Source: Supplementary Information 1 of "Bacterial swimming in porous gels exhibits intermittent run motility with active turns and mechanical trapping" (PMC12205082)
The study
The authors film the soil bacterium Pseudomonas putida KT2440, a rod about 2 µm long and 1 µm wide with a tuft of flagella at one end, in semisolid agar (0.25% or 0.3%). They track single cells of the wild-type and of two flagellar motor mutants (ΔmotAB and ΔmotCD), and compare the tracks with a mathematical model of swimming.

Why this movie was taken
It is an example of the single-cell recordings used for tracking. It is a single-panel, label-free phase-contrast view. The tracking recordings were made 30 µm above the dish bottom, at the edge of the spreading culture, with a 20x objective at 20 frames per second. The red line in the later frames appears to be the tracked path of the cell. The printed clock runs from 0.00 to 13.80 s, about 0.05 s per frame. Scale bar 10 µm. The caption does not give the strain or agar concentration; wild-type in 0.25% agar is likely but not certain.

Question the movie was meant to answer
How does an individual cell move through the agar gel, and how do its speed and direction change over time?

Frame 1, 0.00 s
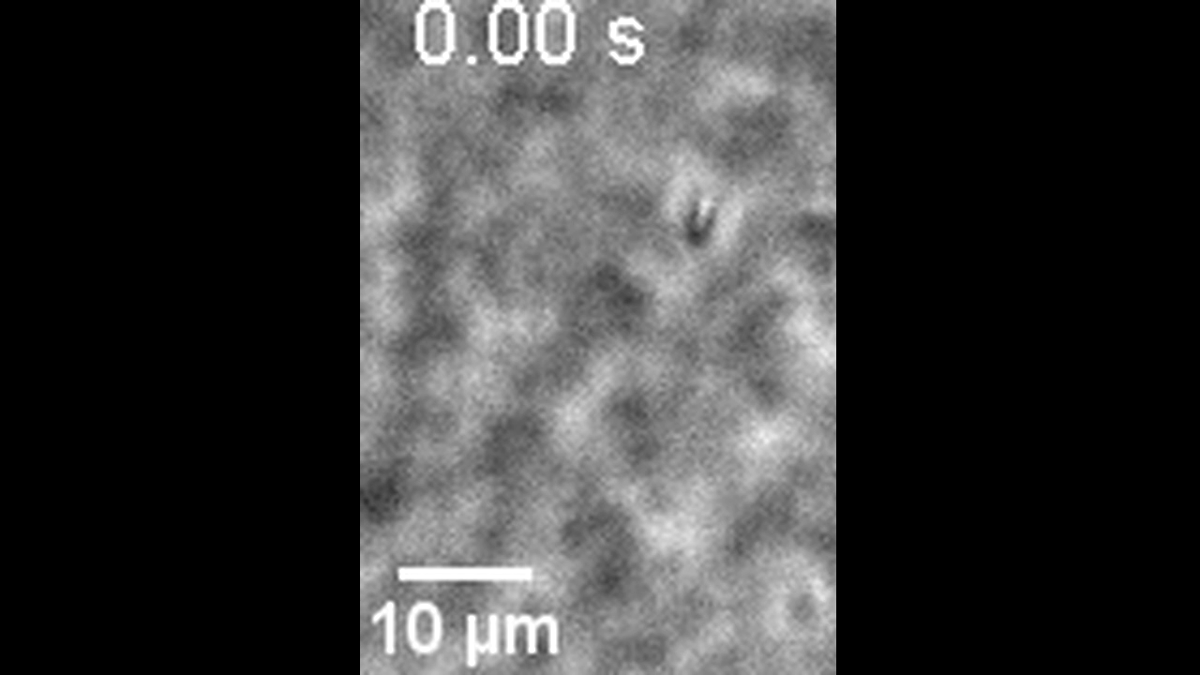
A single *Pseudomonas putida* cell sits inside an agar gel, a fluid-filled polymer mesh whose pores give it room to swim but also dead ends to get caught in. The rod is driven by a tuft of helical flagella at one pole. Each flagellum is turned by a rotary motor whose torque comes from ion-driven stator units, MotAB and MotCD. Other work on this species shows that the tuft can push the body, pull it, or wrap around it and drive it like a screw [PMC5711944], and that switching motor rotation reverses the swimming direction. In open liquid, runs are interrupted by stops and such reversals; in agar, longer stops arise as well, when the mesh traps the cell [PMC13507469]. A reversal may be what lets a trapped cell back out. The recording asks how these runs, stops and turns combine into one cell's path.

At 0.00 s one cell lies in the upper right of the field. Its outline is short and faint with a bright core and flanks, so the rod is probably tilted or somewhat out of focus. The mottled surroundings probably include gel texture and out-of-focus material, but the pores and the flagella are not resolved. One frame cannot show whether the cell is swimming or trapped, nor which pole carries the tuft.

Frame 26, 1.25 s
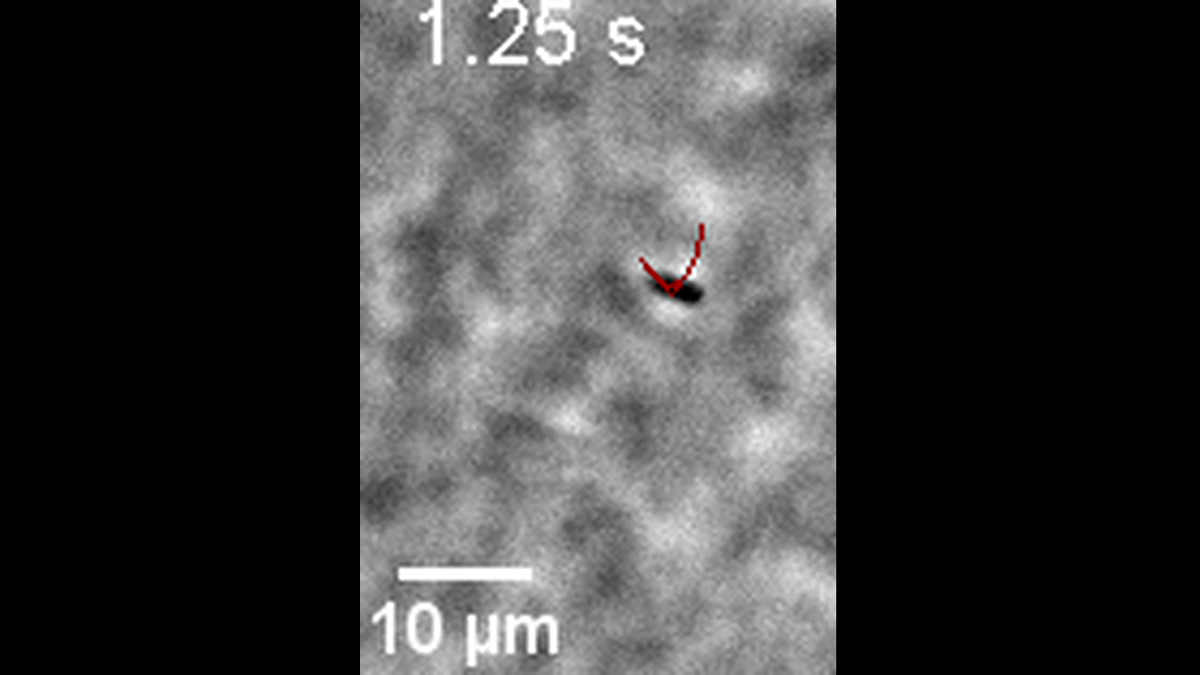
The cell swims in short runs broken by abrupt turns and pauses. It first stays in place until 0.35 s, then darts off at roughly 30 µm/s or more, too fast and directed for diffusion, so the flagella must be driving it. After about 6 µm it turns by more than 90° by 0.55 s and heads off on a new leg. The rod is foreshortened at the corner, so the turn is probably partly in depth; a motor reversal with the body swinging round, or a deflection by the gel, could produce it.

The new leg ends after about 3 µm, by 0.65 s, and the cell waits there about 0.2 s. It then springs back about 2 µm between 0.85 and 0.90 s, at 30–40 µm/s, and by 1.05 s has retraced its path to the corner. Backing out along its own track at swimming speed suggests a motor reversal, perhaps from a dead end, though neither is visible directly. By 1.25 s it has stalled again, its body turning slightly, probably confined by the mesh.

The rod now looks longer and darker than at first, so it has probably levelled into the focal plane.

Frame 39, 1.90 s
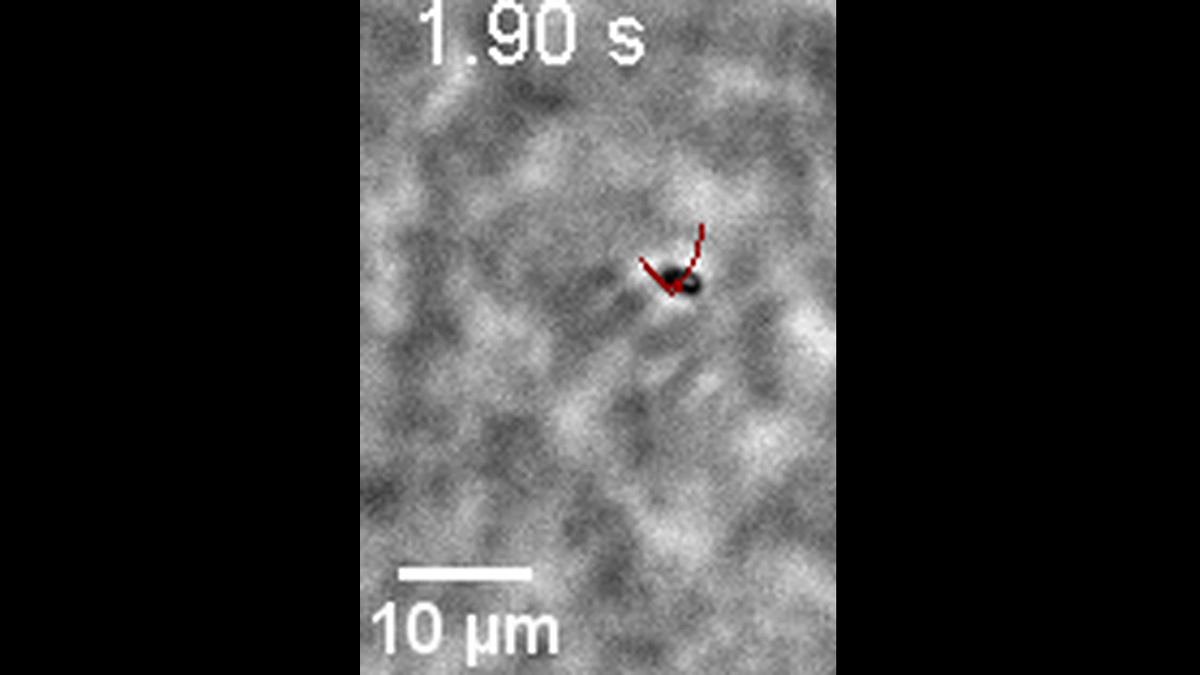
The cell stays trapped for the whole interval, and its body tilts without travelling. Its centre shifts by less than 1 µm in 0.65 s, against the roughly 30 µm/s of its fast run, so the stall at the corner has now lasted about 0.85 s. That is longer than the pause before it backed out of its second leg.

The rod lies nearly flat until about 1.45 s. By 1.70 s it looks shorter and one end has turned bright in the centre, so that end has probably swung out of the focal plane. It then holds this pose to 1.90 s. The flagella may still be turning and levering the body against the gel, but passive rotation in a small pore could also give so modest a tilt. Stalled motors, a tangled tuft or a blocked path would look alike here. Turning in place may eventually point the cell at an opening, but it has not escaped yet.

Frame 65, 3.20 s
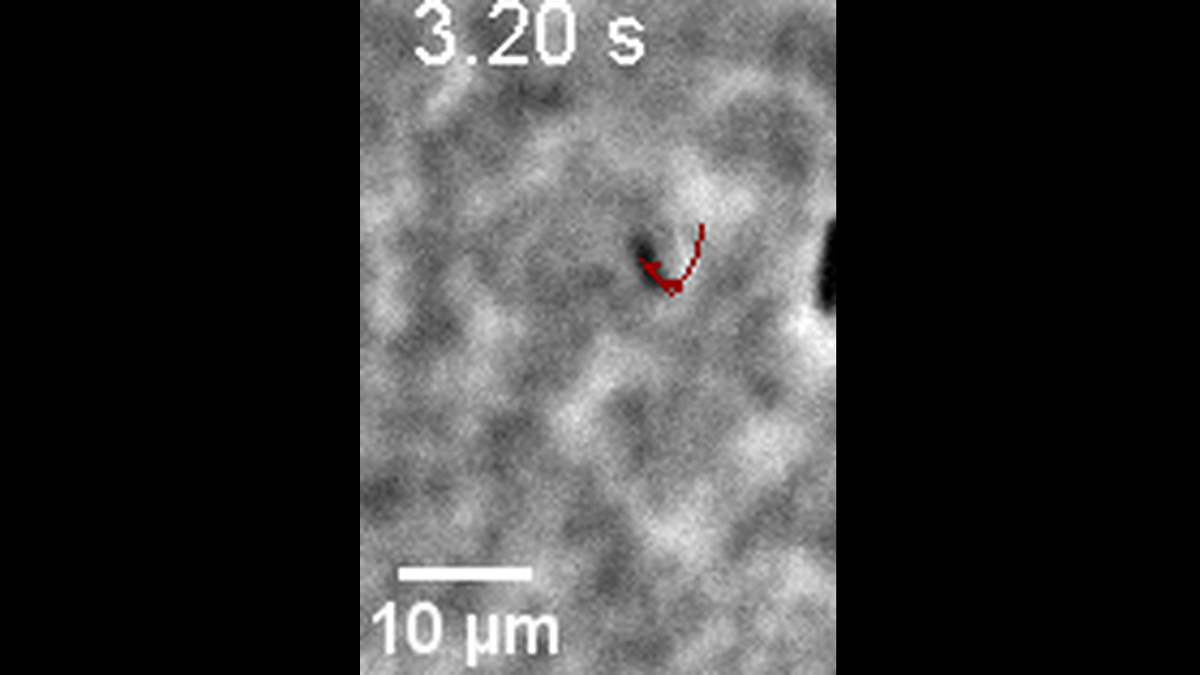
The cell escapes its trap at the corner, only to slip back into the dead end it left about two seconds earlier. It stays pinned until at least 2.75 s, a stall of about 1.7 s, while the bright end darkens, so that pole probably swings back toward the focal plane. By 3.00 s the rod is extended along its old second leg, having moved about 2.5–3 µm in at most 0.25 s. That averages at least 10 µm/s, so the release is abrupt.

Because it leaves opposite to the way it arrived, a motor reversal probably freed it, though a shift of body or gel could also have opened the way. By 3.20 s it has stalled near the old turning point, steeper and fainter, probably drifting out of focus. Shuttling along one line suggests that the mesh offers a narrow channel here.

A second, larger body, probably another cell or pair, arrives at the right edge and turns there.

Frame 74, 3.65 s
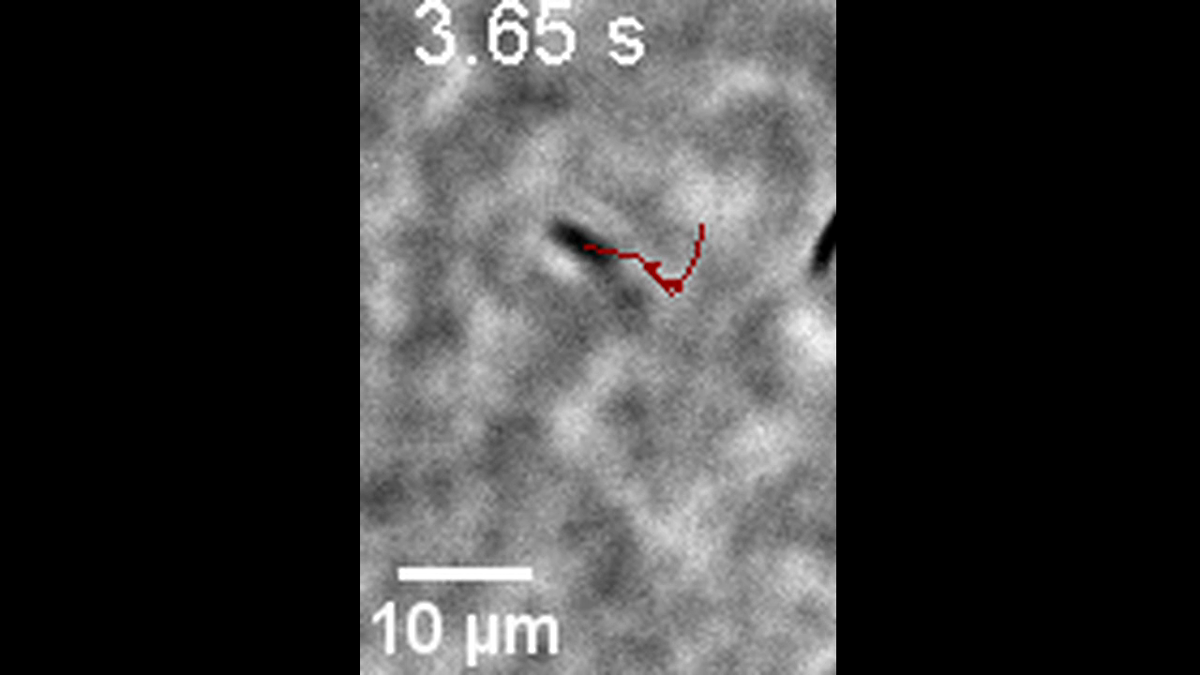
The cell gets past the supposed dead end by pivoting about its position and then swimming off along a new line. Between 3.20 and 3.40 s the rod swings by roughly 70° while its centre moves little more than 1 µm, and it darkens as it comes back toward the focal plane. Brownian motion would turn such a rod only about 10° in that time, so the turn is probably active. The rod holds this new heading to about 3.55 s, then covers nearly 4 µm by 3.65 s, at 35–40 µm/s on average. That is at least as fast as its first run, so the flagella can still deliver strong thrust after the long stalls.

This exit needs no motor reversal: the cell continues away from the corner, probably with the same end leading. Flagellar torque against the mesh may have turned the body until it met an opening, though a shift of the gel could have helped. The spot I called a dead end now looks more like a bend or a narrow junction, passable once the rod is suitably aligned.

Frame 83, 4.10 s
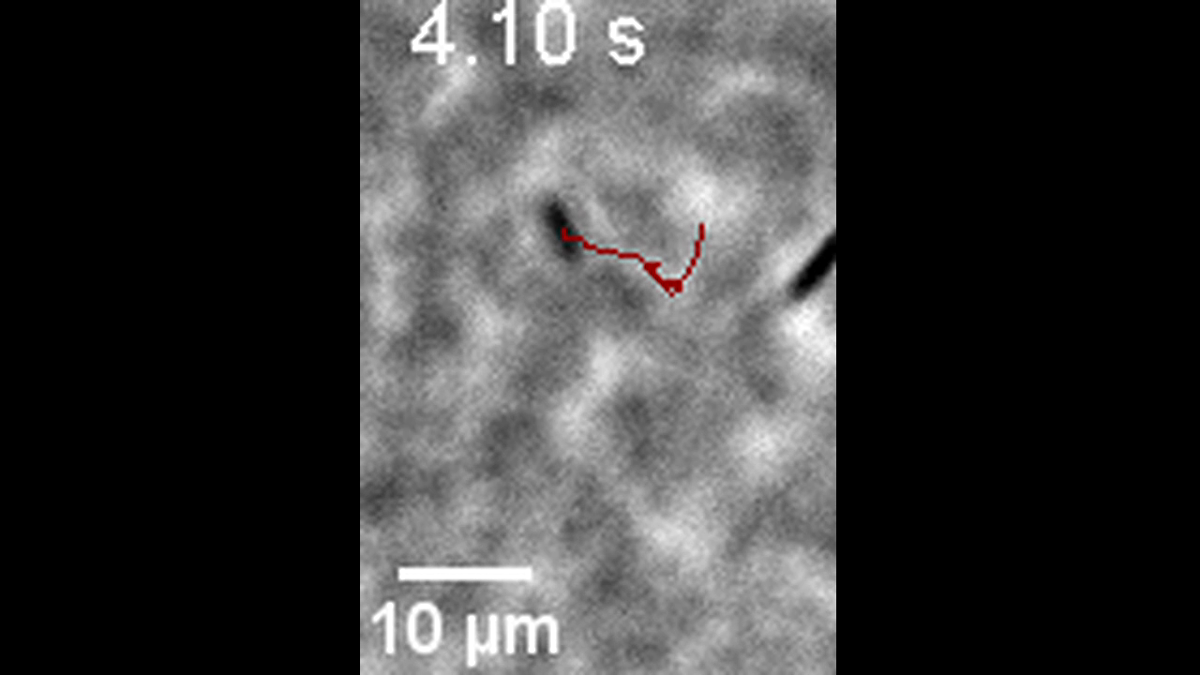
The tracked cell's fast run ends almost as soon as it began, and the gel probably turns the cell aside. It barely advances from 3.65 to 3.70 s, then by 3.80 s the rod has swung about 35° while its centre moves only 1–1.5 µm. The front end shifts less than the rear, as expected if the front met an obstacle and thrust or momentary contact swung the tail round; momentum cannot carry so small a cell. A reorienting flagellar tuft would look similar. The cell then stays put, its new heading unchanged, to 4.10 s, so this turn, unlike the last, has not yet found a way through.

The neighbour at the edge shows confined swimming more clearly. Its body rocks back and forth through tens of degrees within about 0.1 s, probably levered by turning flagella, then slides lengthwise 2.5–3 µm between 4.00 and 4.10 s, near 30 µm/s. At 5 µm or more in view, it is probably a long or dividing cell.

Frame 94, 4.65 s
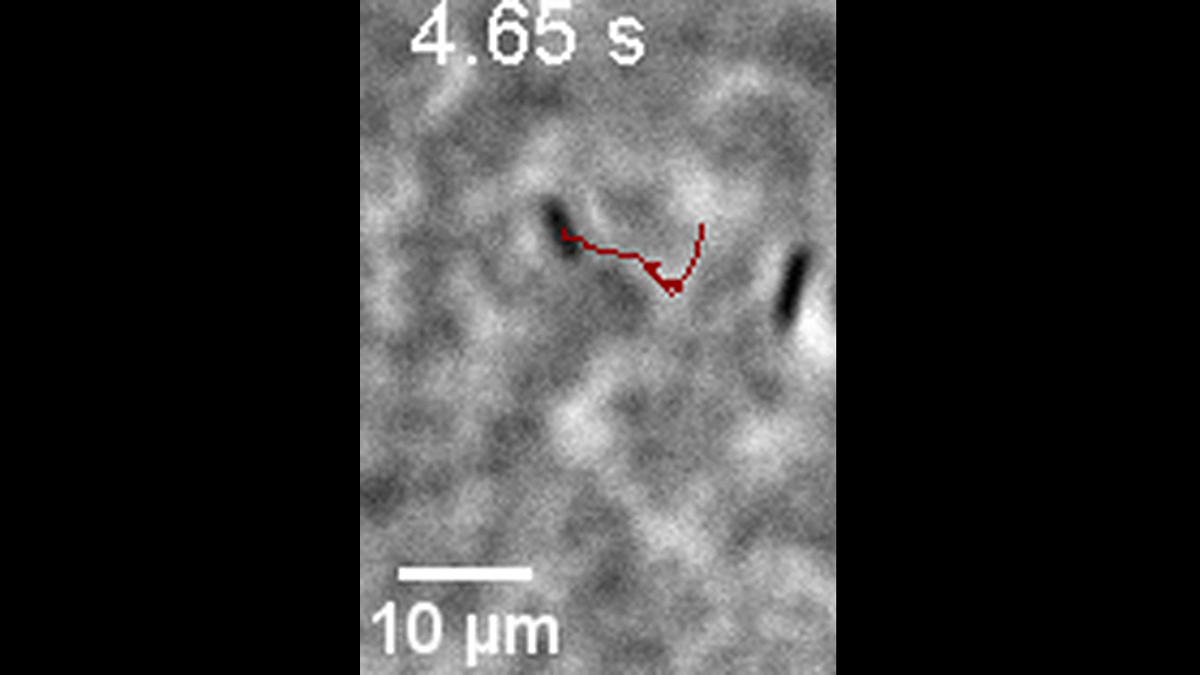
The tracked cell stays lodged for the whole interval, so its stall since about 3.80 s has now lasted roughly 0.85 s, half as long as the one at the corner. Neither its centre nor its heading shifts measurably, the heading holding to within about 3°. A free rod this size should turn by some 10–20° in half a second through Brownian motion alone, so the mesh, or adhesion to it, is probably gripping the body. Its flagella could be pushing it into a tight gap, or the motors may have paused; the frames cannot distinguish these.

The neighbour shows how quickly a turn can end such a wait. From 4.20 to 4.60 s it keeps its place near the edge, its heading shifting only slightly, then swings about 40° within 0.05 s. That is far too fast for passive rotation of so long a body, so flagellar thrust probably levers it round, perhaps after a reversal. The end nearer the tracked cell moves less, suggesting a pivot near there. Now wholly in view, it measures nearly 6 µm, supporting a long or dividing cell.

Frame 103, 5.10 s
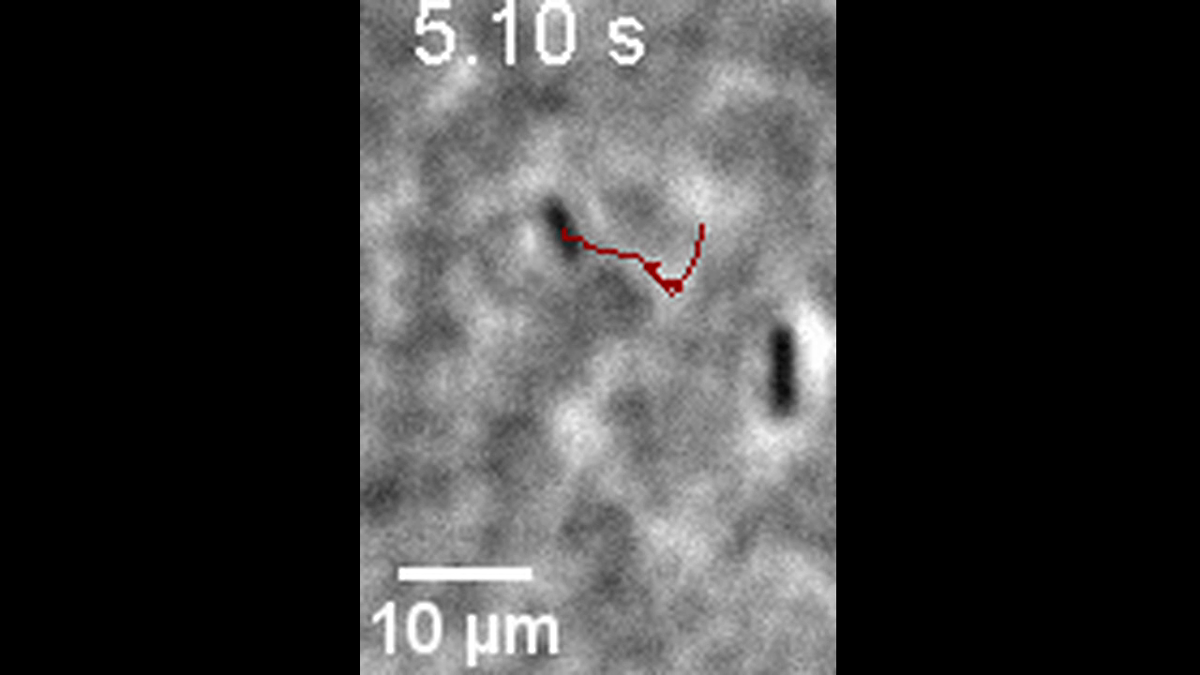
The neighbour, freed by its sudden turn, swims away in two short runs separated by a pause and does not reverse. It slides lengthwise about 3.5–4 µm by 4.80 s, at roughly 25 µm/s, stays put until at least 5.00 s, then covers another 2–2.5 µm by 5.10 s at a similar speed. Since it resumes in the same direction, this pause needs no reversal to end it.

During the pause the leading end looks fainter and blurred, as if dipping out of the focal plane. By 5.10 s that end is sharp again and the body has turned about 10°. The front probably met gel, and continued thrust or a small change in tilt brought it into an opening, though a brief motor pause is also possible.

The tracked cell remains lodged at the same heading, its stall now about 1.3 s. The neighbour's progress argues against a field-wide loss of motility, so the tracked cell's hold-up is local or its own.

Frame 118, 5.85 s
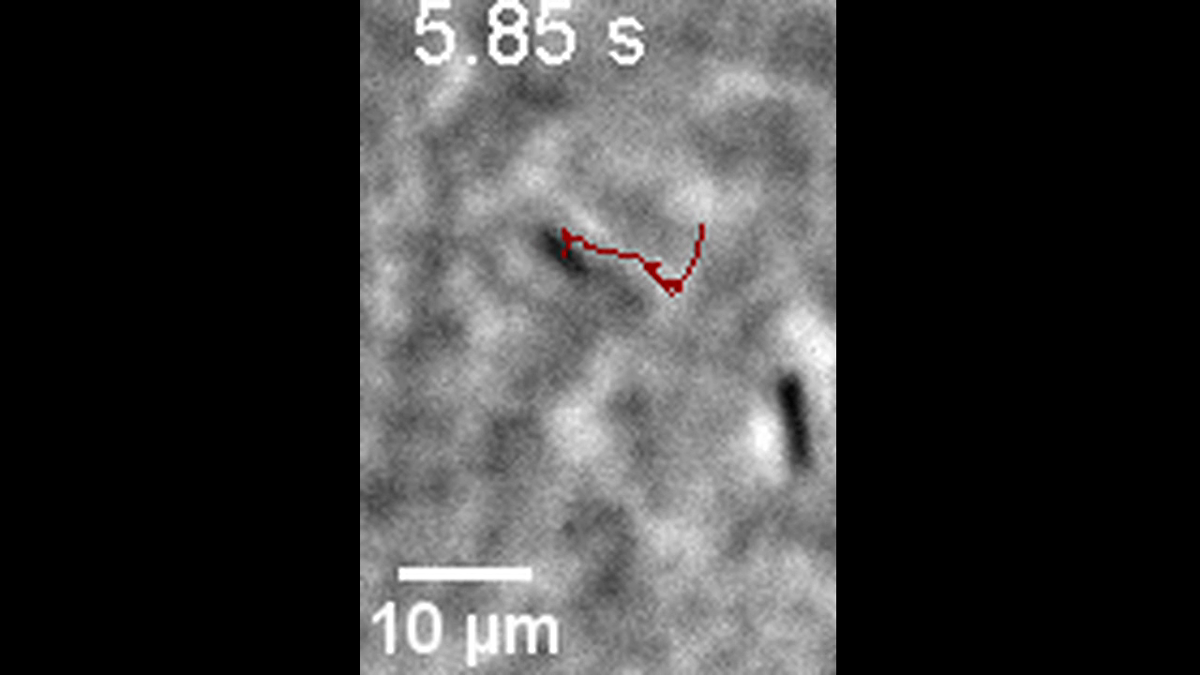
The tracked cell begins to come free after its longest stall so far, about 1.9 s, and does so by backing up. Apart from a brief rocking of roughly 10° near 5.20 s, it stays wedged until at least 5.70 s. By 5.85 s its centre has shifted about 1.5 µm, mostly along its own axis and toward the end that trailed on the last run, while the body swings 20–30°. A motor reversal, pulling the rod out of the tight gap it had pushed into, is the likeliest cause, as at the corner. But this shift is small, averaging at least 10 µm/s, so a slip or relaxation of the mesh could also have released it.

The neighbour keeps advancing with the same end leading, but by stops and starts. It moves in two spurts of 1.5–3 µm at up to roughly 20 µm/s, separated by a pause of about 0.15 s near 5.25 s, and comes to rest about 4–5 µm further on by 5.50 s. It then stalls to 5.85 s. Its speed within a spurt is not much below that of its earlier runs, so the gel is probably holding up its long body repeatedly, though weaker thrust could contribute.

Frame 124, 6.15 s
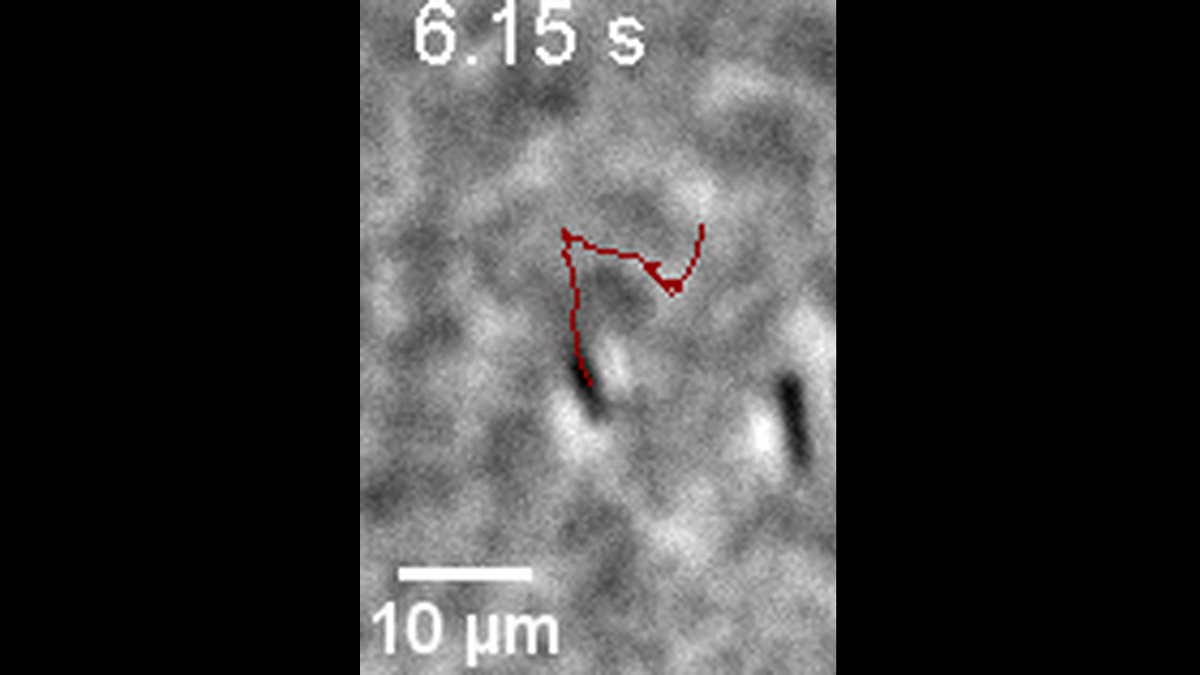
The tracked cell completes its escape and makes its longest, fastest run so far, about 10 µm in the 0.25 s from 5.90 s, averaging close to 40 µm/s. The end that trailed into the trap now leads, and such sustained thrust makes a motor reversal much likelier than the slip or relaxation of the mesh I left open at 5.85 s. The motors can clearly still drive the cell hard after a long stall.

Unlike at the corner, the cell does not retrace its path. Its body swings about 40° by 5.95 s and darkens, probably levelling into the focal plane, before it runs down a fresh leg. Reversal plus a pivot thus opens new gel. The run slows to roughly 15–25 µm/s around 6.05 s, then speeds up as the heading bends about 20°, so the front probably brushed gel and slid past, though a change in flagellar thrust is possible.

The neighbour stays stalled with its heading unchanged.

